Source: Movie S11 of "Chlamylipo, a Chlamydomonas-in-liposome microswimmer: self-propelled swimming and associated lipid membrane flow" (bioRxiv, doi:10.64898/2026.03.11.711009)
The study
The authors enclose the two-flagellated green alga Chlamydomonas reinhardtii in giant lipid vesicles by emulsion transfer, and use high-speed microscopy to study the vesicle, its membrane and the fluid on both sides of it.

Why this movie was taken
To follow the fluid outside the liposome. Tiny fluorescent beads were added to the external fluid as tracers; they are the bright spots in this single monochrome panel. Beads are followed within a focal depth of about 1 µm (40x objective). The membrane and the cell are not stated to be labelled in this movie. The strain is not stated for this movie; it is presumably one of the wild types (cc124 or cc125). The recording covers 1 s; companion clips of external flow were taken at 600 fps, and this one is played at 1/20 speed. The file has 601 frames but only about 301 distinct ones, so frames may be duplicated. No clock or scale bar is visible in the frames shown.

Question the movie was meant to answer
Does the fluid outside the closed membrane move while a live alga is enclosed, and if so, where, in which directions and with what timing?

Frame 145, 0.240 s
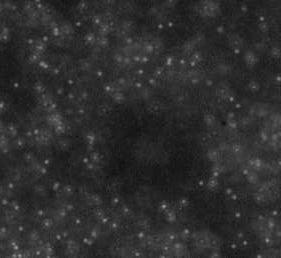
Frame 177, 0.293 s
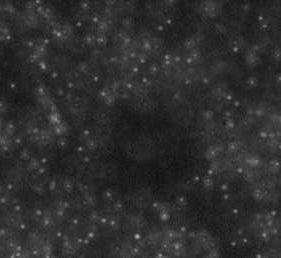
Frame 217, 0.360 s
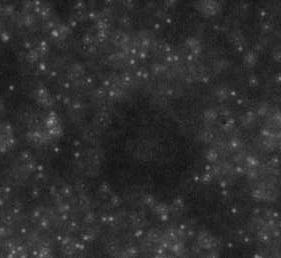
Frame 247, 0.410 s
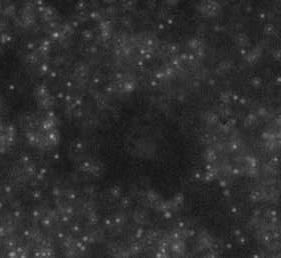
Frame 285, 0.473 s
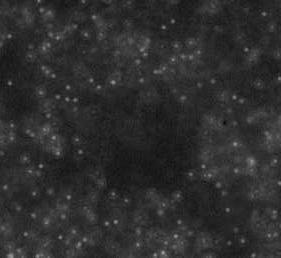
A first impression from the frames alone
Near beads trace open loops, not back-and-forth lines, in each beat-like cycle. Frames: beads dip, slip back and rise forward, then repeat (0.368-0.385 and 0.393-0.410 s), ending ahead each time. Established: at negligible inertia, a reciprocal body motion gives no net displacement over a cycle. Inference: the loops suggest that the membrane or vesicle moves nonreciprocally at about 40 Hz, for example sliding and normal displacement out of phase, so the enclosed breaststroke's time asymmetry survives transmission through the bilayer. Loop sense and area could be mapped around the vesicle as a pumping signature.

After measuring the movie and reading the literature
Beads outside the vesicle rock, perhaps looping slightly
Tracer beads outside one vesicle that holds a swimming alga mostly rock toward and away from it about 40 times a second, with a probable thin loop close to the membrane; the stepwise forward creep in the flagged frames is a slower flow that reverses about four times a second, and the paper already describes all of these motions.

The alga inside the vesicle drives the outside fluid about 40 times a second (39.8 Hz). The first reader saw beads at the upper edge dip, slip back and end ahead in two beats, and read open loops that betray nonreciprocal motion passing through the membrane.

What counts against it comes first. In the flagged frames 0 of 16 beads can be told individually from a drifting line plus noise. Pooled area exceeds the off-beat controls over two beats but not over three. The window is too short for a strong test: injected loops of aspect 0.5 are found only about half the time. Over the whole movie 61 of 1060 orbits pass as loops, no more than the 8-14% false positives of lines injected into far beads.

The forward step is real: 13 beads drift 2.36±0.37 px per beat. A steady drift opens any back-and-forth path, so this is enough for what was seen. It is not a property of each beat: above and below the vesicle the drift reverses about four times a second. The paper attributes this alternation to the cell's rotation, which turns first the flagellar and then the median plane into view.

Pooled over the second, a loop near this one vesicle is probable. Signed area repeats from beat to beat for near beads, r = 0.31 at lag 1 (164 tracks) and 0.24 at lag 4 (75 tracks), but not for far beads, 0.01 and -0.06. Near area is larger at the beat than at neighbouring frequencies, though partly because the major axis is larger there. Orbits are thin, aspect 0.16-0.20 against 0.09-0.12 from noise, and point at the vesicle. 'Not back-and-forth lines' is too strong.

The inference of nonreciprocity is physically sound but was not tested. The membrane is invisible here, so sliding and normal motion could not be separated. Optical displacement at the vesicle edge, out-of-plane motion and leakage from the changing drift remain untested. Nonreciprocity is also unsurprising: the vesicle swims, and the paper shows protrusions that form in front, move back and vanish, and names this cycle as the cause.

The paper already reports 'small, rapid circular motions' of outside beads and plots them in Fig. 4 from this recording; the published version repeats it. S9 and S10 are excerpts, not repeats, and S8 is too coarsely sampled to compare. There are therefore no independent repeats.

What is left as new is only numerical: the probable loops are thin and confined near the membrane, in one vesicle. A map of loop sense needs more vesicles, a visible membrane and faster imaging.

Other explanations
Drift plus purely linear rocking: sufficient for the flagged window (0 of 16 beads rejects a line), about 65% there; for the whole movie about 15%, because it does not predict signed area repeating over four beats near but not far.
Changing drift leaking into the per-beat area: the 4 Hz reversal bends each beat's baseline. Not run as a separate test; my hand estimate is about 0.2 px² for a 1 px rocking, against a repeatable near area of 0.9-1.0 px², and its sign should change within about 0.1 s while lag-4 correlation stays positive. Could contribute part.
Brownian or localisation noise: gives 0.3 px² per beat even far away but no repeat; under 5%.
Camera shake or compression: far beads show no positive repeat; the speck stays fixed only at pixel level, sub-pixel shake not measured; under 5%.
Optical displacement at the oscillating vesicle edge, bead swaps, out-of-plane motion: not tested; about 15% as a main source of the near area.

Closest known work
PMC13333194 (opened, passages): published version of the same study and the nearest paper; same circular/back-and-forth outside motion, about 4 Hz migration, time-irreversible deformation. Left as new: only the numbers (thin aspect, near-only repeatability).
PMC4992151 (opened, passages): loop-like tracer paths near free Chlamydomonas, induced per passage by the far field, not per beat through a membrane. It cites Guasto et al. 2010 on oscillatory flows, which I did not open.
PMC9407364 (opened; no match for tracer, flow field, membrane flow or beads): bacteria propel vesicles through membrane tubes; different mechanism.
PMC7892747, PMC8860840 (abstracts only): theory of a squirmer inside a drop. PMC8758135 (abstract only): flow around confined Chlamydomonas, no vesicle.

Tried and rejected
Per-bead ellipse fits as proof (0 of 16 in the window; 61 of 1060 overall, a check, not above the 8-14% false positives of). Pooled signed area in the window (excess over two beats, none over three). Sector-averaged orbits (mostly at noise, a few wide near the membrane). Second-harmonic area (small). S9/S10 as replicates (same recording). S8 as positive control (undersampled); one S8 script failed. A steady forward ratchet (drift reverses). Vesicle outline by dark-zone threshold is rough, so near/far distances are approximate. Injection recovers area with a bias of about +0.1 to +0.16 px² even for a line.

